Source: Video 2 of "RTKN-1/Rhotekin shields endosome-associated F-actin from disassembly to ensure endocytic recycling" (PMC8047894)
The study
The authors work in the intestinal epithelial cells of living C. elegans. They study how actin filaments on endosomes are regulated during endocytic recycling, the return of internalised membrane proteins to the cell surface, and test the role of RTKN-1, the worm homologue of Rhotekin.

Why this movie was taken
It is the mutant half of a pair; Video 1 is the wild-type counterpart. The animal is a young adult (24 h after the L4 stage) carrying rtkn-1(ok1404), a null deletion allele. Red is hTAC-mCherry, a recycling cargo (human interleukin 2 receptor alpha-chain) that is taken up independently of clathrin and marks endosomal membranes. Green is GFP-Utrophin-CH, a probe that binds F-actin. Yellow is where the two signals overlap. Single merged panel, live confocal imaging, one frame every 1.6 s over 108.8 s; the printed clock is in seconds. No scale bar is drawn in the frames shown.

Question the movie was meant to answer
In a cell without RTKN-1, how do the cargo-labelled membrane structures change shape and position over time, and how do they relate in space to the F-actin signal?

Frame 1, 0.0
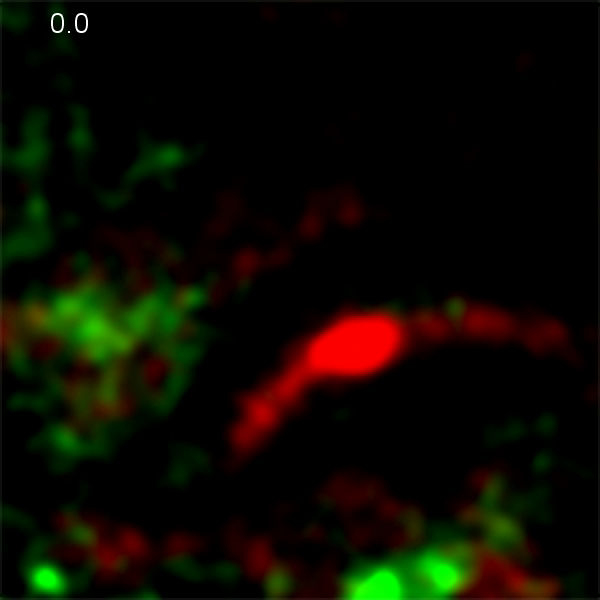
The gut epithelial cell sorts internalised membrane proteins on endosomes, and hTAC reports one such route. After clathrin-independent uptake it enters endosomes, and in worm intestine it normally returns to the basolateral surface through a network of tubules and vesicles. In other cells, branched actin on endosomes helps shape tubules and supply force for their scission, but the filaments must be kept in balance and turned over. This animal lacks RTKN-1, so the movie asks how cargo membranes behave without a candidate regulator of that actin.

At the start, cargo is concentrated in one swollen endosomal body with an arm at each end. One arm is thick and continuous with the body, while the other is fainter and beaded, perhaps a varicose tubule or a row of closely spaced vesicles. Utrophin-CH shows little F-actin along this structure, apart from a small patch against the beaded arm and a faint trace at the body's edge, although weak filaments could fall below the display threshold. Most F-actin lies elsewhere, in a meshwork interspersed with dimmer cargo membranes and in dense patches beside others. The body is probably cargo held up in recycling, but one frame cannot show whether it is stalled, fusing or about to divide.

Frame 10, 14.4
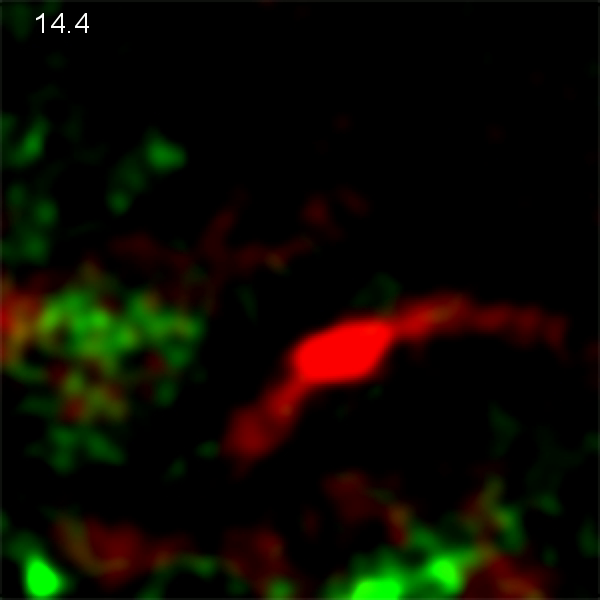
The endosomal body holds on to its cargo and both arms for these 14 s, with no lasting break in either, while its connection to the fainter arm becomes more substantial. From about 8 s the near part of that arm brightens with hTAC, and by 14.4 s the body's end tapers into it. This favours a varicose tubule over a row of separate vesicles, at least near the body. Cargo-rich membrane is probably being drawn from the body into the tubule, though bending into the focal plane would look similar, and the body is too bright on display to reveal a small loss.

Weak F-actin accompanies this change. It moves along the arm at first, gathers into a patch where the arm meets the body from 8.0 to 12.8 s, then has largely gone by 14.4 s. A small hTAC bump points toward the patch at 9.6 s and does not persist. So actin does reach this membrane without RTKN-1, as a burst of about 5 s rather than a stable coat. It may be helping to pull or bend the tubule; its proximity alone cannot show that. The opposite arm narrows and beads slightly but stays attached, so beading here has not led to scission.

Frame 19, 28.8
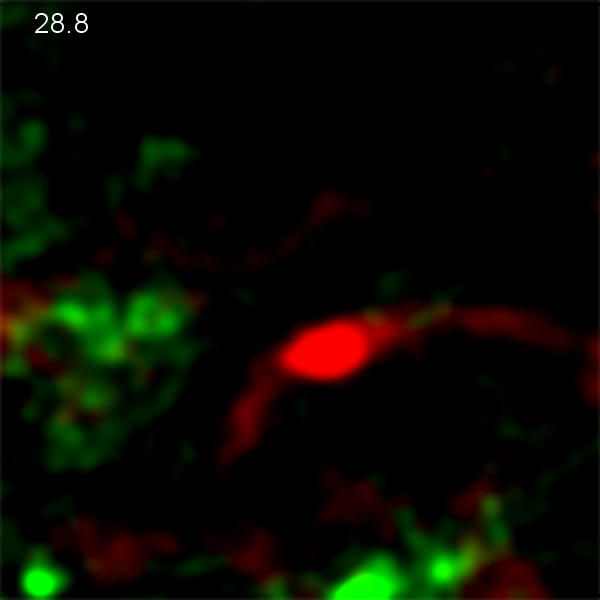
The cargo-filled endosome remodels into a longer, smoother tubule without visibly dividing. By about 22 to 24 s the formerly beaded arm has lengthened and evened out, reaching toward another hTAC-labelled membrane at the edge of the field. This strengthens the case for a continuous varicose tubule, though whether it joins that neighbour is unresolved: a narrow dark gap separates them at 28.8 s. The opposite arm thins and dims, and the body becomes more compact. Membrane and cargo are probably being redistributed into the long tubule, but tilt out of focus could contribute.

F-actin returns to the body–tubule junction and now stays longer: a short streak stands there from about 22 to 26 s, and a weak spot remains through 28.8 s. By then another streak lies obliquely across the tubule, where hTAC is dimmest. Actin could be constricting or pulling the membrane there, but the tubule still looks continuous, so this is at most a candidate scission site.

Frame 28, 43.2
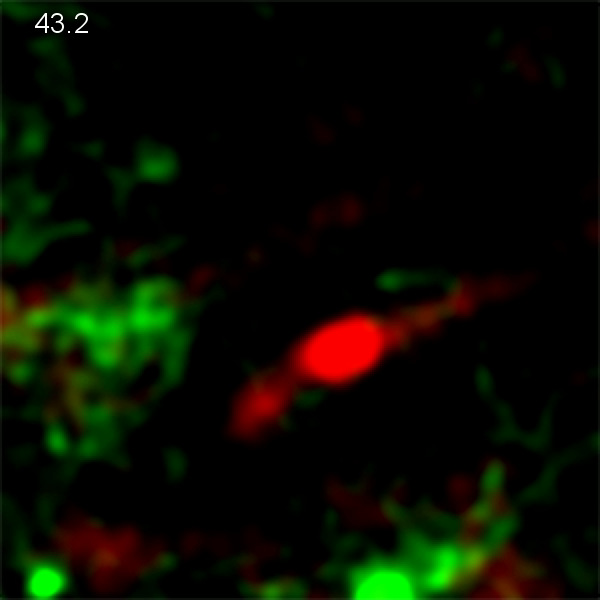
The long tubule pulls back without delivering its cargo or splitting. From about 32 s its far end withdraws from the hTAC-labelled neighbour, which has itself left the field by 38 s, so no lasting junction formed. The tubule swings, straightens, and by 41.6 to 43.2 s is thinner, dimmer and beaded again. Its smooth form was therefore reversible, perhaps because a pulling force was lost, though a tilt out of focus could exaggerate the shortening.

The candidate scission site did not cut: its F-actin condensed to a bright spot at 32 s, then weakened from about 34 s without vanishing, while the membrane stayed continuous. Weak F-actin still crosses the tubule at 40 s, and by 43.2 s it has spread into a curved streak along and beside it. Meanwhile the opposite arm shortens and gathers cargo into a bulb, still joined to the body by a dimmer neck, with a small F-actin patch near that neck from about 32 s. Without RTKN-1, actin still assembles on and beside these tubules, but here such contacts have not produced visible scission.

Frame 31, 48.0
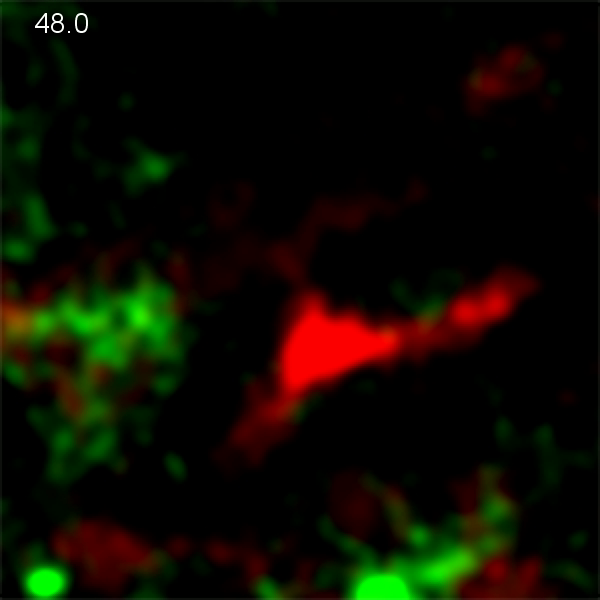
The endosomal body puts out a third projection, changing from a compact oval to a three-cornered reservoir. A faint bump at 46.4 s becomes a broad, cargo-filled point by 48.0 s, aimed at a dim, beaded hTAC thread that has run from the edge of the actin meshwork past the body since the start. A faint trail suggests contact with that thread, but fusion is not shown. Utrophin-CH shows no clear F-actin at this new tip, so microtubule motors or tethering to the thread could be pulling it. Focal shift also has a part: the whole endosome's visible hTAC rises by more than half in 4.8 s, and other dim membranes brighten with it, so some membrane probably moved into the imaged plane.

The long tubule also regains hTAC, ending in two bright beads, so its earlier thinning was not a lasting loss of cargo. F-actin beside it changes from a curved streak to a loop, then a patch against the dimmer stretch between body and beads. This is a second candidate constriction, but membrane still spans it. The opposite arm dims and loses its bulb, yet remains attached, with F-actin still at its neck.

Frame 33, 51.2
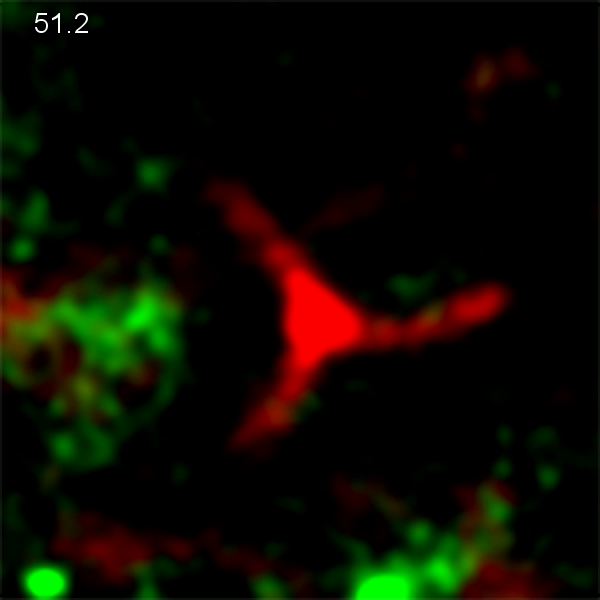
The endosome turns its third corner into a full tubule within 3.2 s, becoming a three-armed reservoir. At 49.6 s the new arm is a short neck whose end meets two faint hTAC branches. One is the outer half of the dim thread that was already there; the other leads away from the body, near faint membrane seen at 48.0 s. By 51.2 s this second path has filled with hTAC and the arm is about three-quarters as long as the older long tubule, while the thread stays dim. Cargo may be flowing into an existing tubule, or a motor may be drawing out a new one across the thread. Movement into focus remains possible. The body becomes a smaller triangle and shifts toward the new arm, which fits tension at three corners and membrane being drawn from the body. Utrophin-CH shows no clear F-actin along this arm, so a large local actin patch does not seem to be needed.

F-actin persists against the long tubule, yet its two end beads merge into one smooth, slightly retracted tip and the tubule stays continuous. The second candidate constriction has therefore not cut. The opposite arm regains hTAC, with F-actin still beside it.

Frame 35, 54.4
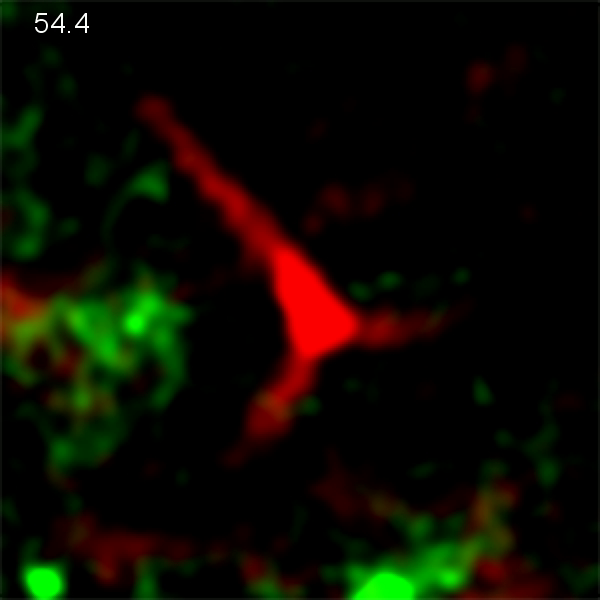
The endosome now shifts its membrane from one tubule to another. The new arm roughly doubles in length in 3.2 s, straight and with a blunt tip that advances in both frame steps. This steady progress favours a motor drawing the arm out along a microtubule over focal drift, though cargo filling an existing tubule is not excluded. The body stretches toward the arm, as expected if membrane is pulled from it. Utrophin-CH still shows no clear coat along the arm.

Meanwhile the older long tubule tapers and dims from its far end, leaving a short, faint stub. No separate carrier is seen leaving, so retraction into the shared reservoir is more likely than scission, but tilting out of focus would look similar. F-actin beside it breaks into small, weak spots, while the patch at the third arm persists without cutting it.

The dim hTAC thread that the new arm crosses shows on both sides of it, as beads beyond the arm and a faint strand toward the actin meshwork. It is probably a separate varicose tubule passing the arm, or touching it, rather than a branch the arm has lost.

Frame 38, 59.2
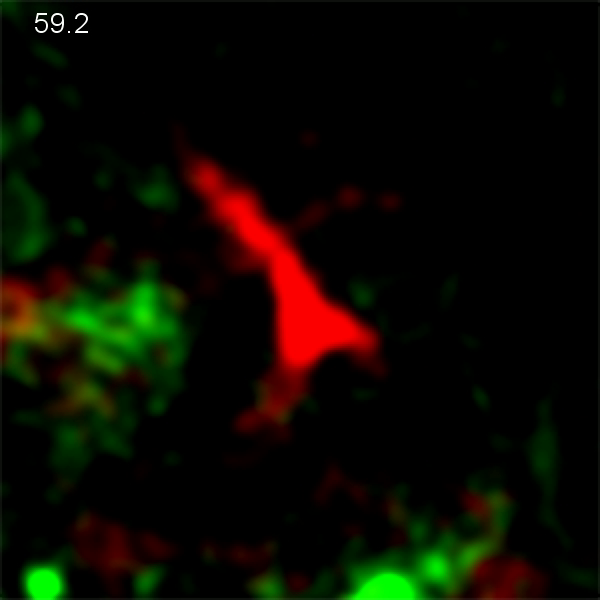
The endosome reverses its newest arm, which pulls back toward the body without shedding a visible carrier. The arm advances slightly more, ending in a thin tip at 56.0 s, then withdraws over the next 3.2 s to leave only a faint wisp beyond its blunt end. As it shortens, its remaining length thickens and fills with hTAC in uneven swellings. This fits membrane and cargo recoiling into a shorter tubule, perhaps after a motor let go, though fresh cargo flowing from the body or a focal shift could add to it.

The older long tubule does the opposite: its stub nearly vanishes at 56.0 s, then the same corner pushes out a thick, cargo-filled point with a faint bent tip by 59.2 s. That supports retraction rather than scission earlier. The third arm dims and shortens but stays attached, with weak F-actin on it.

Utrophin-CH shows no lasting coat on the retracting arm, and the actin near the regrowing corner is sparse. The dim beaded thread stays in place while the arm moves past it, and at 59.2 s its nearest bead touches the arm's flank. That is contact at most; whether the two membranes are joined is not resolved.

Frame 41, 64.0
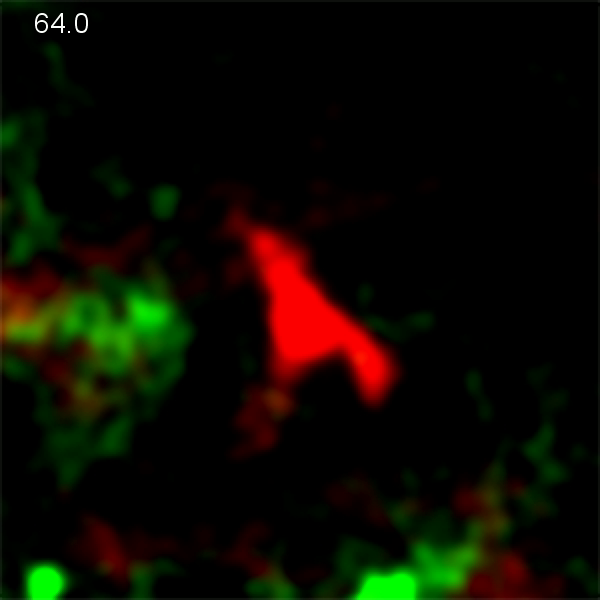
The endosome keeps shifting membrane through its shared body, taking in one arm while extending the opposite one. The newest arm shortens in every frame, losing more than half its length by 64.0 s, and its base broadens into the body. No cargo-filled piece is left ahead of the blunt tip, only a faint wisp. Such steady shortening supports recoil after a pull was lost, rather than scission.

The regrowing corner fills its faint bent tip by 60.8 s, then lengthens and swells into a thick, blunt arm. Membrane and cargo probably flow there from the retracting side, helped by a new pull, though focal tilt could contribute. Utrophin-CH shows only a thin streak near this arm and, at 64.0 s, a tiny spot over it, so F-actin does not visibly lead its growth.

The third arm dims near the body, leaving a weak outer piece with F-actin at the neck. That is another candidate constriction, but faint membrane still appears to span it. The dim thread beside the retracting arm fades without showing a firm link to it.

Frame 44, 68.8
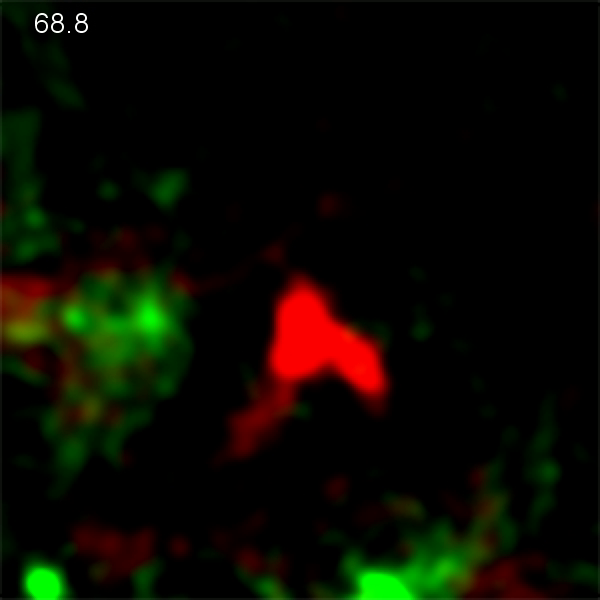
The endosome finishes taking back its newest arm and rounds up, keeping nearly all its visible bright cargo. The arm's outer part loses hTAC sharply by 65.6 s, then shrinks, and by 68.8 s the body ends in a blunt point. Cargo therefore probably drains into the body as the tubule collapses, though tilt could add to the dimming. A dim speck remains just ahead of the point, on a faint thread that runs to hTAC membrane at the edge of the actin meshwork. This lies where the older dim thread ran before the arm formed, so it is more likely that thread, uncovered again, than a remnant shed on retraction. The speck may mark a contact between the two compartments, but a join is not established.

The third arm meanwhile regains hTAC and forms an unbroken tubule, so its neck was not cut. The F-actin there weakens and ends up beside the membrane. The regrown arm bends, then shortens slightly to a faint tip, with only sparse F-actin along its outer side. Again, actin contact comes and goes without visible scission of a cargo-rich carrier.

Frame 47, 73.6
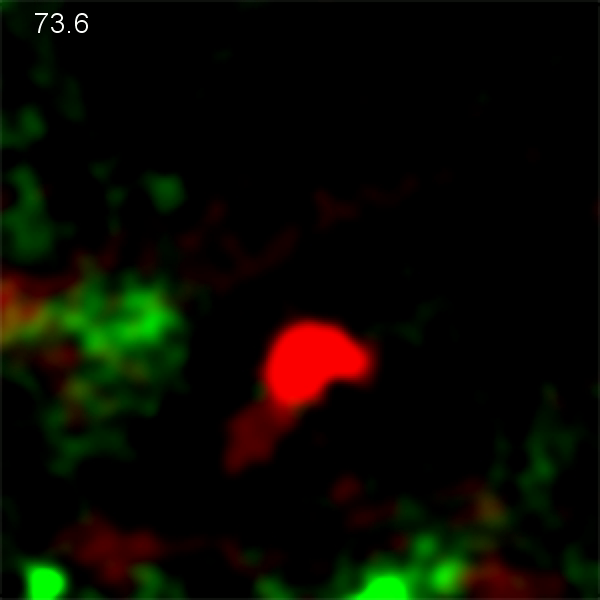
The endosome relaxes into a compact, rounded reservoir, taking up what remained of two projections while keeping most of its bright cargo. The blunt point left by the newest arm flattens frame by frame and is gone by 73.6 s. The regrown arm shortens to a stub as it swings away from its earlier direction. Such gradual rounding, with no carrier seen leaving, is what membrane tension would do once outward pulls weaken, though focal tilt could add to it. The body also shifts toward the third arm, now the only long one, perhaps because that arm still anchors it.

The dim hTAC thread stays behind as the body withdraws, and by 73.6 s it looks like part of a faint network extending past it. It kept its place while the arm came and went, so it behaves as a separate thin tubule, and any contact with the body did not last.

The third arm stays dim, with a broader outer part. Small F-actin spots flank its neck, yet hTAC still spans it, so prolonged actin contact has still not visibly cut this tubule.

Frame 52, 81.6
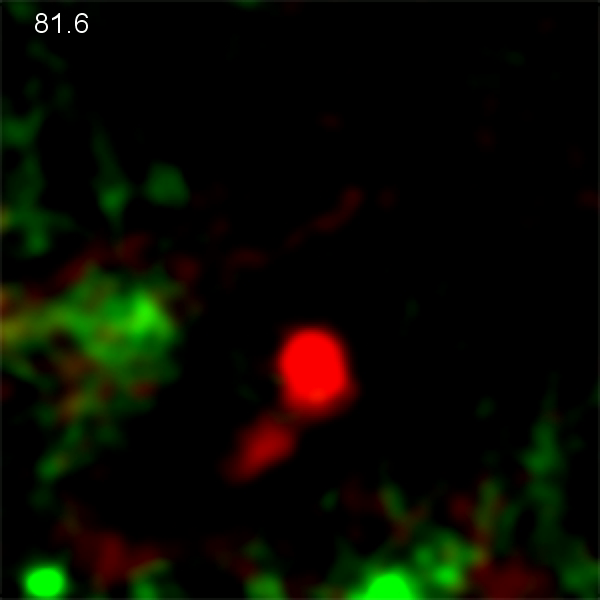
The endosome finishes rounding into a compact oval, and its last arm becomes a separate-looking, cargo-filled lobe. The stub of the regrown arm shrinks at 75.2 s and is absorbed by 76.8 s with no carrier seen leaving, as expected once an outward pull ends and membrane tension takes over.

The third arm stays thin and dim until 76.8 s, then hTAC gathers in its outer part from 78.4 s. By 81.6 s this is a bright, elongated bulb, joined to the body by a neck so faint that continuity is uncertain. The body's bright profile shrinks by about 40% over the interval. Until 76.8 s body and arm dim together, which points to rounding or a focal shift; after that the bulb gains about as much visible hTAC as the body loses, so cargo is probably moving into it.

F-actin reaches the neck itself: a thin curved band of Utrophin-CH runs along the body's end and across the neck at 80.0 s, and a short streak lies across it at 81.6 s, where hTAC is weakest. Actin could be narrowing the neck, making this the strongest candidate scission site so far. But earlier necks dimmed and refilled, so a cut is not yet shown.

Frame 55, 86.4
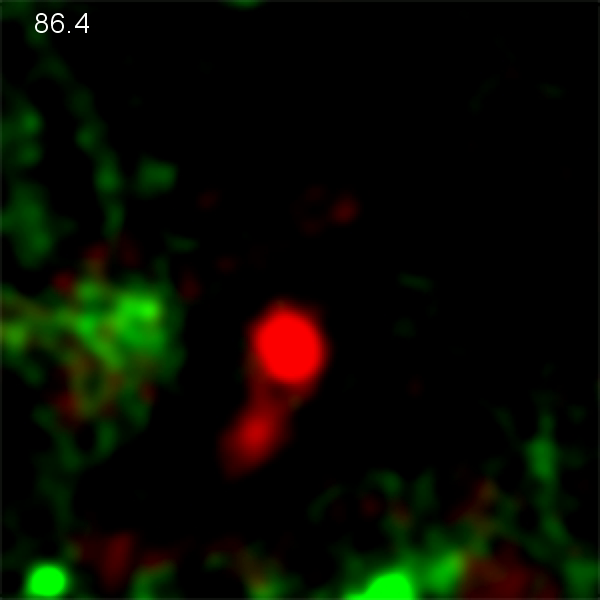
The endosome re-establishes a broad, hTAC-filled link to its outlying lobe, so the strongest candidate scission site so far did not end in a lasting cut. The neck is still faint at 83.2 s, clearer at 84.8 s, and by 86.4 s a cargo-bearing bridge spans it, wide on the side facing the actin meshwork. The body drifts toward that meshwork while the lobe moves less and keeps about the same distance, as expected if the two were tethered throughout. Membrane and cargo probably flowed back into a narrowed neck; brief separation then refusion, or a tilt into focus, cannot be excluded.

The F-actin streak still lies across the neck at 83.2 s, then gives way to spots on either side at 84.8 s, with one left beside the bridge at 86.4 s. The neck therefore refills as actin leaves it, which would fit a constriction that lets go, though the order of the two is not resolved. Without RTKN-1, actin still reaches the constriction, but neither its presence nor the narrowing has produced visible lasting scission.

The separate thin hTAC thread dims and resolves into spots, perhaps by breaking up or leaving focus.

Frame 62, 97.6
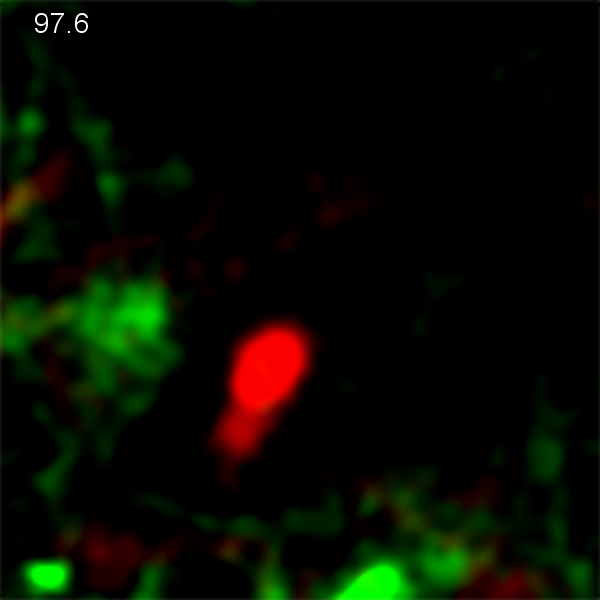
The endosome draws its outlying lobe back into the main reservoir, so the narrowed neck ends by widening, with no visible cut. hTAC still bridges body and lobe through 89.6 s. From 92.8 s the body elongates and tapers into the lobe, and by 96.0 s cargo-rich membrane runs smoothly from one to the other. The body moves toward the lobe as the gap closes, leaving a short, broad tail by 97.6 s. Membrane tension probably pulls the two together while cargo evens out between them. The lasting bridge makes a tethered, continuous membrane more likely than two separate organelles, though brief earlier separation and refusion remains possible.

A thin hTAC tip projects from the tail from 94.4 s, perhaps a new weak pull or the remnant of the shrinking lobe. A fine F-actin strand forms or enters focus beyond it from 92.8 s but does not visibly touch it. Utrophin-CH overlaps the body–lobe junction only faintly and intermittently, so the rejoining proceeds without an obvious actin coat.

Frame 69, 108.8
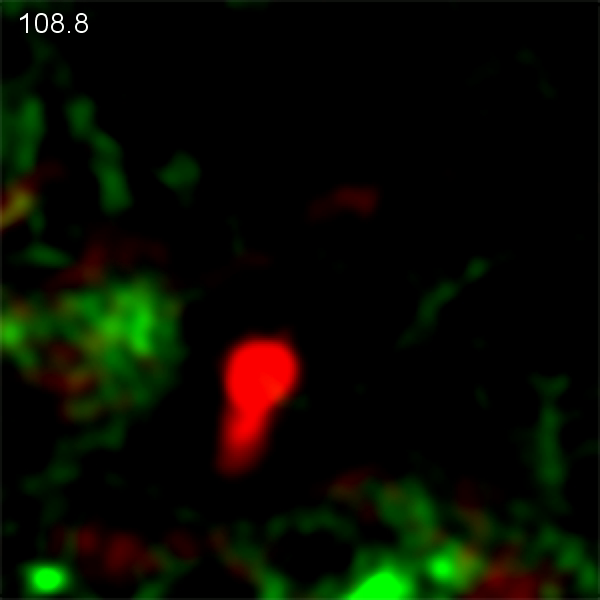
The endosome ends the movie still whole, as a rounded reservoir with one continuous, cargo-filled tubule. The lobe's remnant first stays a broad, dimmer tail that absorbs its thin tip by 102.4 s. From 105.6 s it narrows and brightens with hTAC, merging smoothly with the body. Cargo and membrane are probably flowing back into it under a renewed pull, though a shift into focus could also brighten it. Small corners on the body come and go, perhaps brief pulls too weak to draw out tubules.

F-actin now forms a distinct streak across the body itself. Utrophin-CH marks it from 100.8 s to the end, about 8 s, running obliquely over the cargo and out past the body's shoulder, though it weakens in the last frame. It could be a filament bundle lying on or just above the membrane; one plane cannot show which. It does not gather round the tubule's base. The strand beyond the tail fades without touching it, and another on the body's other side stays apart.

Over 108.8 s without RTKN-1, this endosome repeatedly extends and retracts arms but visibly releases no large carrier. That fits impaired scission with cargo held back, but blaming RTKN-1 loss needs the wild-type movie and more cells.

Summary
In worm intestinal cells, hTAC enters endosomes without clathrin and normally returns to the surface through tubules and vesicles. Here, without RTKN-1, one cargo-rich endosome acts as a shared reservoir, exchanging membrane among projections. It starts as a swollen body with two arms. One arm smooths and lengthens by about 24 s, then withdraws by 43.2 s. A third projection appears at 46.4–48.0 s, crosses a dim hTAC thread that was there from the start, lengthens until about 56 s, and collapses by 73.6 s while another corner regrows and then retracts. The body is a compact oval by 81.6 s, almost separated from an outlying lobe. A broad cargo bridge returns by 86.4 s, the lobe rejoins by about 96 s, and a single thick tubule remains at 108.8 s. Motors probably pull arms out and membrane tension draws them back, but neither is labelled, and focal shifts contribute. F-actin meets this endosome as weak patches and streaks lasting seconds: at an arm's base (8–13 s), across the narrow neck (80–83 s) and across the body (from 100.8 s).

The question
The movie answers the descriptive question partly. The main cargo-labelled endosome changes shape within seconds and drifts toward the actin meshwork, yet releases no visible large carrier (0.0, 48.0, 59.2, 108.8 s). Its strongest candidate scission, at 81.6 s, ends in a restored bridge at 86.4 s. F-actin is sparse and intermittent on its body, arms and necks, whereas the nearby meshwork remains actin-rich and interspersed with dimmer cargo. In the wild-type counterpart, compact hTAC bodies sit in a network of long F-actin cables, and one slides beside a cable to reach dim membrane near another endosome. At the same display level, F-actin covers about a quarter of the area at and immediately around bright cargo there, against under 1% here. The two clips may differ in focal plane and display scaling, and the wild-type clip shows no clear tubule scission in the frames compared. In other work, about 71% of wild-type hTAC tubule budding events ended in fission, but about 26% in cells lacking SID-3, where tubules lingered and retracted [PMC7239482]. The behaviour here resembles that defect, but one endosome in one focal plane cannot exclude small carriers or brief cuts, and assigning it to RTKN-1 needs more cells and rescue.

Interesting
1. The endosome's arms change reciprocally: one shortens as another swells (59.2–64.0 s). They may compete for a limited membrane pool under tension. I am moderately sure of the pattern, less of the cause. Fast volumetric imaging with a microtubule marker, plus acute motor or microtubule inhibition, would test it.

2. The neck to the lobe nearly vanishes while an F-actin streak lies across it, then refills as the streak gives way to flanking spots (80.0–86.4 s). This could be a constriction that lets go. The refilling is clear; continuity at 81.6 s and actin's role are uncertain. Photobleaching the lobe while the neck is faint, with a luminal marker, would show whether exchange continues. Scoring many necks in wild type and mutant would show whether such reversals are normal.

3. The brightest cargo endosome carries little F-actin, while dimmer membranes lie in a lasting actin-rich meshwork. These may be different endosomal stages, with actin recruitment or stability failing on one. The spatial contrast is clear, but its meaning is a guess. RAB-10 and RME-1 markers, actin turnover measurements and acute actin depolymerisation would test it.

